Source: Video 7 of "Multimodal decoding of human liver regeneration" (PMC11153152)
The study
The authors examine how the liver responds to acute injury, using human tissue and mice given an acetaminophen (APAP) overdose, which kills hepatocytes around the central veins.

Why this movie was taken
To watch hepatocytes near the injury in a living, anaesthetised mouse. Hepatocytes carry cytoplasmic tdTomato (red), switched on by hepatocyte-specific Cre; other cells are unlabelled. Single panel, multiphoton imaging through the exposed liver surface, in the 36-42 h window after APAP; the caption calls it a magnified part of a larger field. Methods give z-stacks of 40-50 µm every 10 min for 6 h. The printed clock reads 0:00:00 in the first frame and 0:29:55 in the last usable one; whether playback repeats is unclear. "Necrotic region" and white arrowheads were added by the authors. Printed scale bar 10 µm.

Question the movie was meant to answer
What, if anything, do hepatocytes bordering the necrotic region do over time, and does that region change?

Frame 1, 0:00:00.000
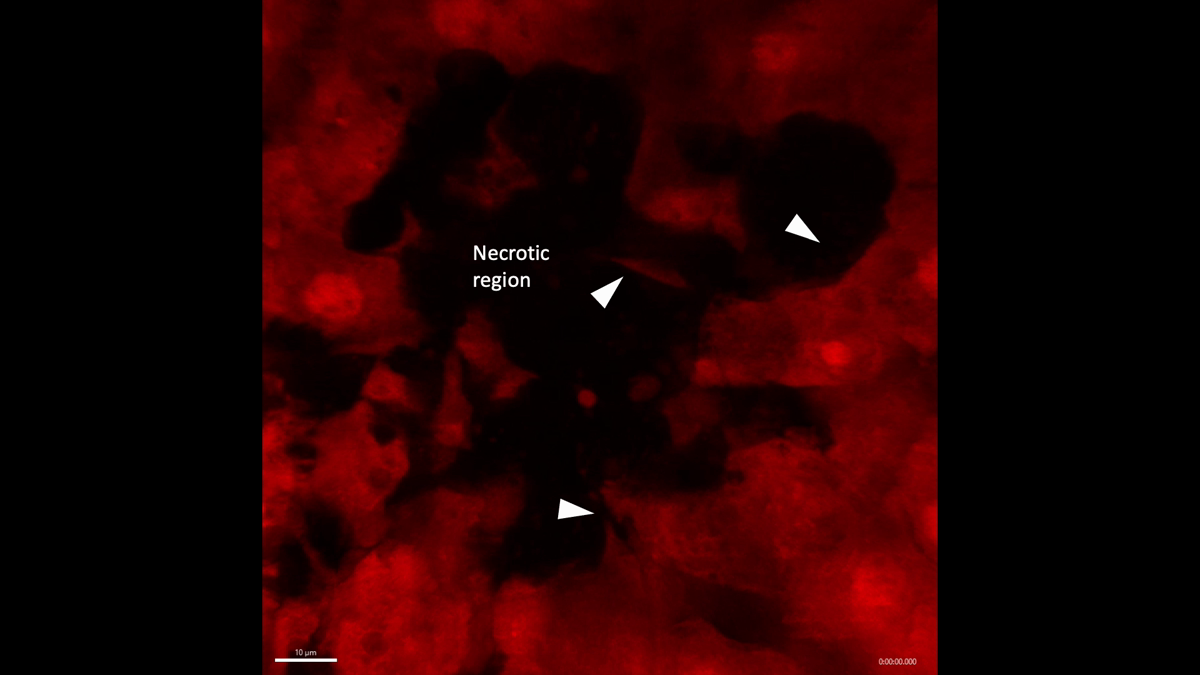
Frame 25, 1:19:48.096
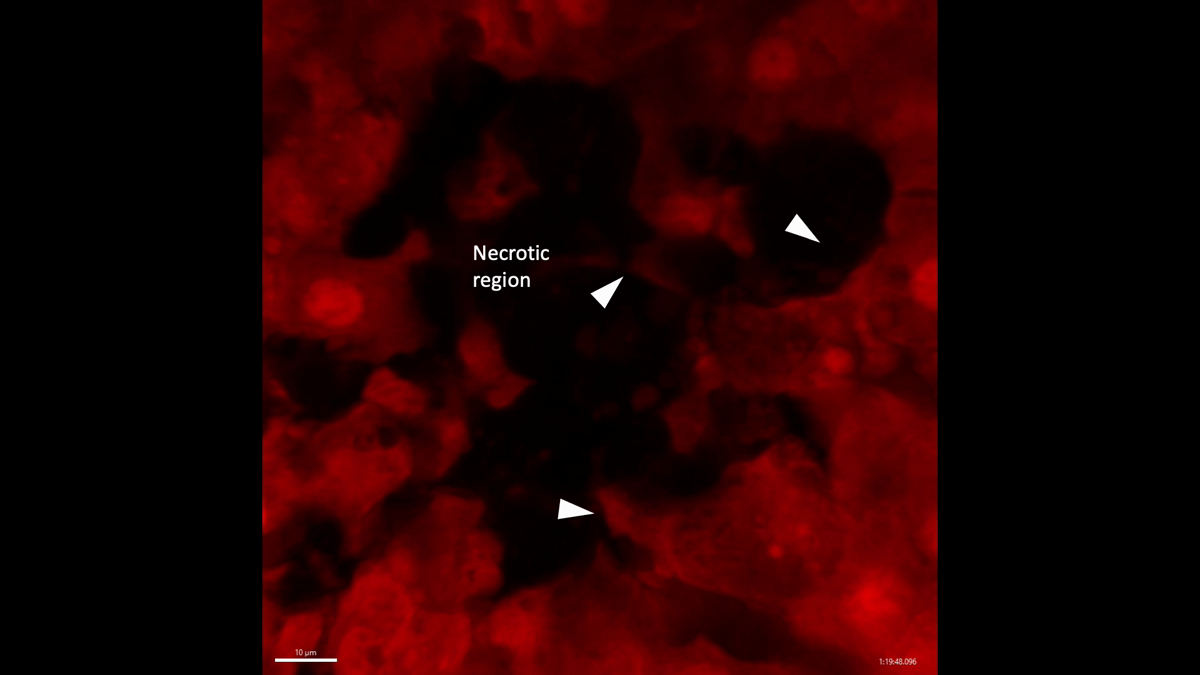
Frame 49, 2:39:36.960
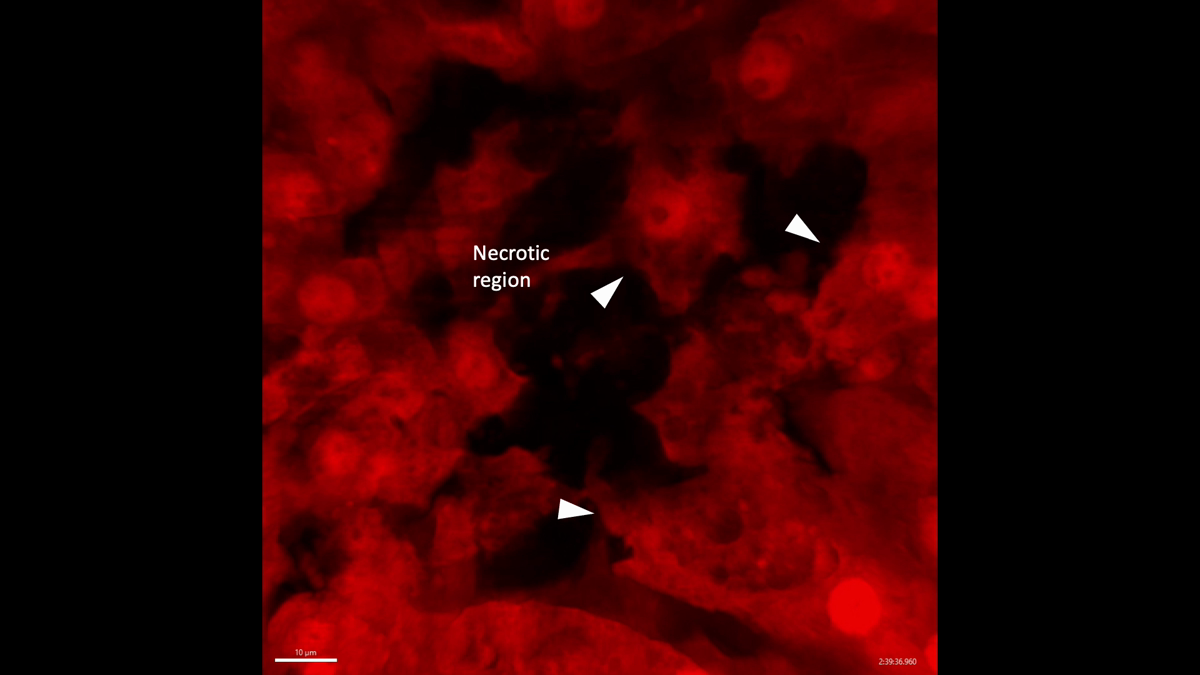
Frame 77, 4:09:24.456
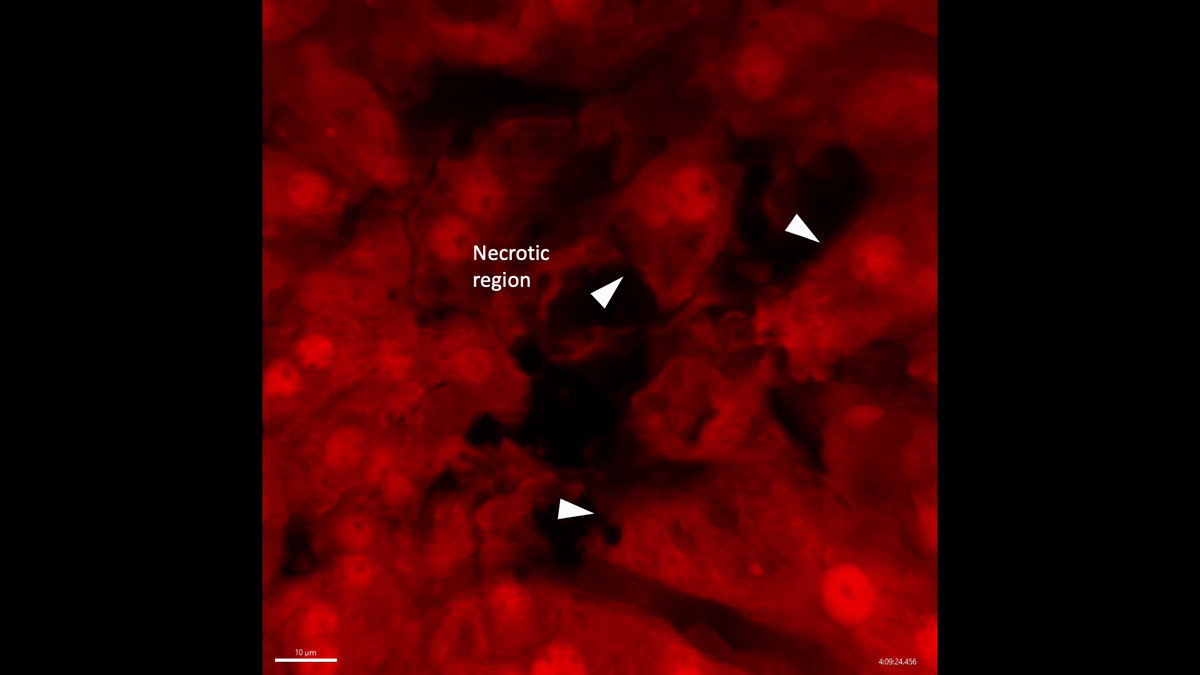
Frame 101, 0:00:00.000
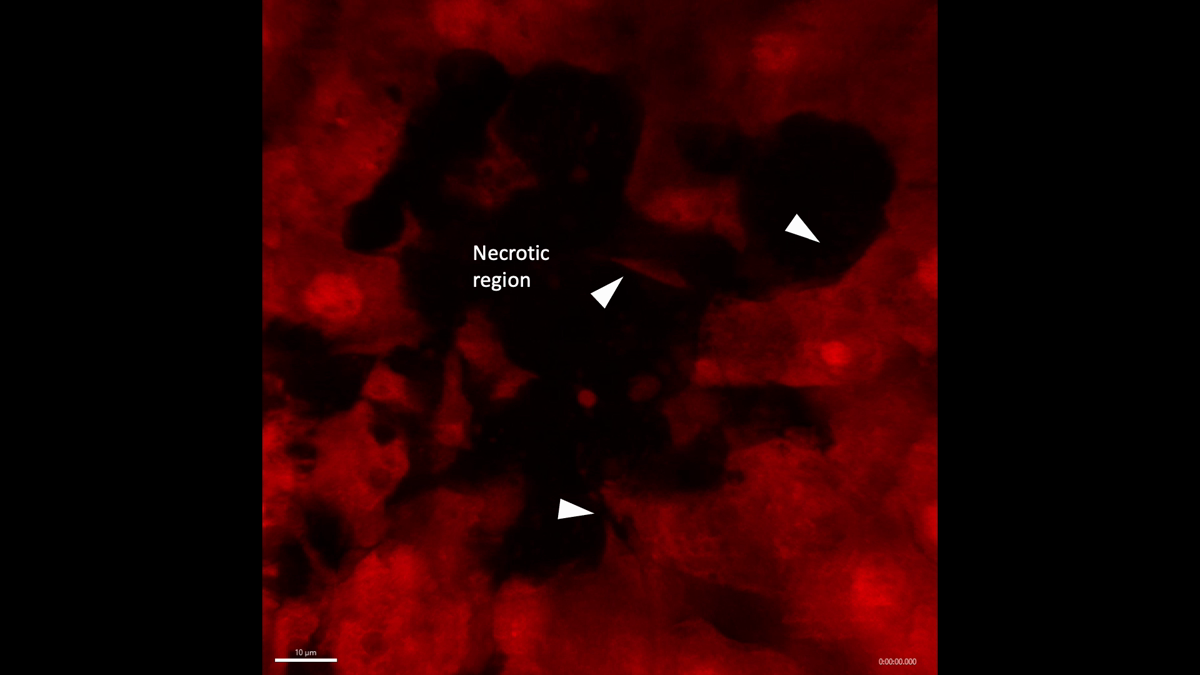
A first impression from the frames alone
A granular hepatocyte with a small bright body fades and narrows as its neighbour reaches into its space. Seen: the profile holds a bright 4-5 µm body from 0:00, which dims by about 1:40. The profile narrows from about 16 to 13 µm between 2:10 and 3:20, and mostly a ring of 6-7 µm is left by 3:39, when the neighbour's tip meets it. Known: injured cells can condense their nuclei and lose cytoplasm when membranes fail. Inference: a late-dying cell may be displaced by a living neighbour, so death and gap filling would be coupled cell by cell a day and a half after the overdose.

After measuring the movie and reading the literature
Granular liver cell profile covered by its neighbour
In one event at the edge of a drug-injured mouse liver wound, a dim granular liver-cell profile becomes narrower in the image as a brighter neighbour advances, but no sustained fading comes first, and the movie cannot show whether the cell died or left the focal plane.

The tests this claim needs, a death dye, the z-stack and a membrane label, are not available. What follows concerns one profile in one field.

At the edge of acetaminophen wounds, surviving hepatocytes move into space left by dead ones. The first reader proposed that one late-dying hepatocyte fades while its neighbour takes its place. The movie loops over 33 time points and is the boxed part of Video 6, so there is no independent repeat: 0 of 5 other movies.

The granular profile is real. From 2:20 to 3:40 its width, measured from a fixed left side, falls from 16.6 to 9.5 µm as a brighter cell comes across it. Earlier, from 0:00 to 1:00, it widened from 13.4 to 16.3 µm, so the net change is 3.9 µm. By 3:50 a ring of 6.5-8 µm is seen there.

Two parts do not hold as stated. The bright body is not inside the granular patch; it lies to the right, in brighter cytoplasm. It varies, is visible at 1:50, and is gone at 2:00, leaving fragments. The core shows no sustained fading against two of three tissue references: 0.69 at the start, a dip to 0.57 at 1:20, 0.67 at 2:00, 0.64 at 3:40 against lower-right tissue. Against this, raw signal ends 20% lower and the ratio to the brightening upper tissue falls from 1.08 to 0.67. A different profile in Video 6 drops from 0.93 to 0.39 in 20 minutes, so an abrupt loss would have been seen, though that cell's death is also unproven.

Depth is the main limit. Far from the wound, nuclei seen at 2:20 are refound in 50 of 88 cases at 3:40 and 36 of 88 at 5:19, after local registration. The plane or tissue therefore seems to change, despite the authors' drift correction. A profile can leave the section without dying. The mostly one-way advance after 2:20, and the paper's 19.4% fall in wound volume, argue against slip alone.

My reading is real advance plus plane change (about 55%). Displacement of a dying cell stays possible (20%), slip alone 15%, break-up of the material holding the body 10%. Cause is untested in all four.

The paper reports sheet migration and real-time necrosis; in the passages and the two intravital figures I opened, nothing describes this coupling. Hepatocytes engulfing dying cells are known from histology. What is left as new is one ambiguous event.

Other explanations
1. First reader's: a late-dying hepatocyte displaced by its neighbour, about 20%. For: low granular signal, 20% lower raw core by 3:40, an early dip (0.69 to 0.57 by 1:20), fragments at 2:00-2:50. Against: the dip recovers by 2:00, no step loss before coverage, the body is not in the patch. Death untested.

2. Focal or tissue slip alone, about 15%. For: far-field nuclear turnover, opposite early edge shift, nucleus entering view. Against: mostly directional advance after 2:20, no sharp focus jump at 1:50-2:00 (correlation 0.94, low end of the usual range).

3. The material between the two, with the bright body, is what breaks up (condensed nucleus, engulfed body or leukocyte), about 10%. For: rounded outline, then loss in one 10-min step with fragments. Against: no border or DNA label; patch and body could be one cell, which would favour rival 1.

4. Bleaching or display scaling: unlikely as the main cause, because the whole frame brightens (mean 58 to 97); this same brightening makes relative dimness hard to read.

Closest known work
Nearest opened: PMC11153152 (source). Same event in its movie; reports front advance, wound closure and necrosis at 24 h. Left over: only a possible, unproven link between one cell's loss and one neighbour's advance.
PMC5790054 (opened by passages): review with histology of hepatocytes engulfing dying cells, paracetamol injury included; static, engulfment not displacement.
PMC10378165 (opened by passages): ConA lesions cleared by macrophages, expanding parenchyma suggested to squeeze them; other model, no single-cell tracking.
PMC10511239 (abstract only): neutrophils burrow into and clear apoptotic hepatocytes.
PMC6925126 (abstract only): fly wound epithelium extrudes dying cells.

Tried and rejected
Loops as repeats: one cycle only. First far-field recovery test lacked shift correction and hit its search limit; replaced in checks. Edge tracker invalid after 3:40. Body peak is a region maximum and follows other structures after 2:00. Whole-image registration too jittery. Other cells in Video 6 viewed but not counted, identity through depth uncertain. Dark area of the comparison profile falls 521 to 237 µm² from 3:50 to 5:20, but not evenly (231 at 4:40, 285 at 4:50), and the same mask also gave 232-307 µm² at 0:30-1:20 from other dark structures, so filling of that space is not claimed. Tests that could not be run: death dye, stack, membrane label.

